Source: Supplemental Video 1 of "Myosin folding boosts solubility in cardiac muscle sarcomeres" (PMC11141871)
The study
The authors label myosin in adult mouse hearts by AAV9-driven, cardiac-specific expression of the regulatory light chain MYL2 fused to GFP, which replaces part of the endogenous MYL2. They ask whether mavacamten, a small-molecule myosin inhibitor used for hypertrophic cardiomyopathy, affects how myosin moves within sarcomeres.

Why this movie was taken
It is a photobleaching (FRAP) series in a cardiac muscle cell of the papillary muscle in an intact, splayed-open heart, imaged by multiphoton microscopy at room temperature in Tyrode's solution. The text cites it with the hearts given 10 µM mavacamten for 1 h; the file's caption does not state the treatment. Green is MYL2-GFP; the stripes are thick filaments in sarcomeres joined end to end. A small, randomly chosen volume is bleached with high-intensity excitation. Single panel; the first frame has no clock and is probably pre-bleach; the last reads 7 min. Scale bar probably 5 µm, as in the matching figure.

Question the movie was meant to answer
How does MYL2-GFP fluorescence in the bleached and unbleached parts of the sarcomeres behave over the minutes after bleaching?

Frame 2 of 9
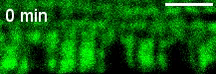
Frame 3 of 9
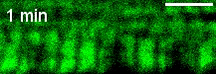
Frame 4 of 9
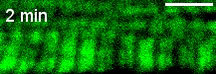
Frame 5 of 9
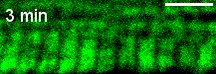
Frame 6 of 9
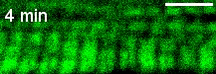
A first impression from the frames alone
The lightly bleached half of an A-band regains a smaller share of its loss than the heavily bleached half, suggesting label is also shared within the A-band. Seen: by the measurements in the notes, bleached halves rose from about 13% to 87% of pre-bleach, about 85% of their loss. The labelled halves rose only from about 59% to 81%, about 54% of theirs. A single outside supply with one exchange rate should restore the same fraction everywhere, as it roughly does between whole A-bands (72-86%). Inference: the halves are probably also coupled to each other, with label leaving the brighter half for the darker one while outside supply tops up both. The earlier reading 'no net loss from the labelled side, so supply is external' would then be incomplete, because gross loss could be hidden by gain. Optical mixing of the halves by drift, or a slower-exchanging fraction in the labelled half, could look similar.

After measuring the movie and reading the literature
Unequal recovery of half-bleached heart-muscle stripes is ambiguous
In six half-bleached heart-muscle stripes from one cell, the darker half regained a larger share of its loss than the brighter half, but this can arise simply because both halves level off slightly below the original brightness, so it does not show that the halves share label directly.

The tests that would settle this (wholly bleached A-bands, fixed tissue, a control-heart movie) do not exist for this paper, so the mechanism is untested.

Bleaching at the junction of two sarcomeres leaves each neighbouring A-band with one dark and one brighter half. In this one cell, the dark half regained the larger share of its loss in 5 of 6 A-bands at 7 min: on average 87% against 69%, a gap of 0.09-0.28 after registration. The sign is not safe in every region: over 36 measuring choices the 5-7 min gap runs from -0.23 to +0.38, because the brighter half lost little. Drift and blur exist, but simulated alone with uniform recovery they give only 0.01-0.06.

The first reader argued that one outside supply should restore equal fractions, so the halves must share label. That holds only if the supply restores full brightness. On average both halves end at the same level, somewhat below the start (difference -0.03, interval -0.08 to 0.01), although single bands differ by up to 0.12. If both simply approach 0.85, their shares must be 83% and 60%, with no exchange between them.

Fits do not settle it. A common reduced plateau without coupling and coupling with a full plateau trade places according to registration and brightness correction; the plateau fit is better in 4 of 6 bands raw and 5 of 6 registered, but the coupled fit wins by 5.7 AIC in the registered and corrected version. A fit with both terms is best in all versions, yet its coupling interval includes zero. Simulations show that my method would usually tell two pure cases apart, and that the data lie between them, so a mixture is possible. For coupling: differences within bands fade faster than those between bands, a result that leans on one band. Against it: at 1 min the halves have regained the same 24%, where simulated coupling gave 22% and 16%, a weak test.

Sharing within the sarcomere is already the source paper's reading: its text and Fig. 1C describe the labelled side falling as the bleached side rises. PMC8972040, which I opened, treats exchange along the filament, not between halves. What is left here is descriptive: the halves' separate fractions, and the fact that the labelled half gained in 6 of 6 bands, unlike Fig. 1C, so label or focus from outside must contribute. The asymmetry by itself does not show sharing between the halves.

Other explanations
1) Extra exchange between the halves on top of outside supply (main cause about 25%). For: within-band faster than between-band decay, and the AIC results listed above that favour a coupling term; labelled halves fall in Fig. 1C of the paper. Against: coupling interval includes zero; at 1 min the bleached half has the larger fraction in only 2 of 6 bands registered and 1 of 6 raw, where simulated coupling gives 22% v 16%; the labelled half gains in 6 of 6. The 1-min test is weak because the labelled half's loss is small. 2) Drift and growing blur (main cause about 12%; likely contributor). For: contrast loss in unbleached stripes. Against: uniform recovery plus drift gives a gap of 0.01, with added blur 0.04-0.06, against 0.18-0.19 seen; drift and blur without recovery move the bleached half +2% and the labelled half -10%. No single simulated case reached the full seen gap: reduced plateau 0.10, reduced plateau with blur 0.12, coupling 0.09. 3) Slower-exchanging fraction in the labelled half (about 8%): not tested. 4) Black clipping: would slightly lower, not raise, the bleached half's fraction (inference).

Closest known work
Nearest: PMC11141871 (source, opened): same preparation, reports MYL2-GFP moving from the labelled to the bleached part of the same sarcomere. Left as new: only the per-half recovered fractions in this movie and the net gain of its labelled halves, neither of which establishes a mechanism. PMC8972040 (opened, passages): photoconverted Myh3 in myotubes, release and insertion concurrent, faster at filament tips, about 20% replaced in 10 min; does not compare halves of a band. PMC9528119 (opened, one passage): stochastic replacement in cardiac filaments, cites earlier FRAP exchange. PMC6451077 (opened, passages): pixel-based FRAP model with binding, immobile fraction and imaging bleaching; states that recovery is complete only if bleaching does not significantly change total fluorescence and nothing is immobile, which is the plateau point made here. PMC4479983 (not opened, search opening only): FRAP of arbitrary bleach patterns.

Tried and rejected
Smooth-deformation registration and brightness correction did not remove the gap. Drift and blur simulations did not reproduce it alone, nor did any other single simulated case fully. Between-band v within-band decay: suggestive of coupling but leans on A10. Joint fit of coupling and plateau: coupling interval spans zero. Leave-one-band-out and per-band fits: the preferred model changes with the band omitted. Donor search: unbleached A-bands show no progressive loss beyond a few per cent; the strip above falls 0.85 -> 0.80 while the lower strip rises 0.62 -> 0.95, but tissue deformation prevents calling it a donor.

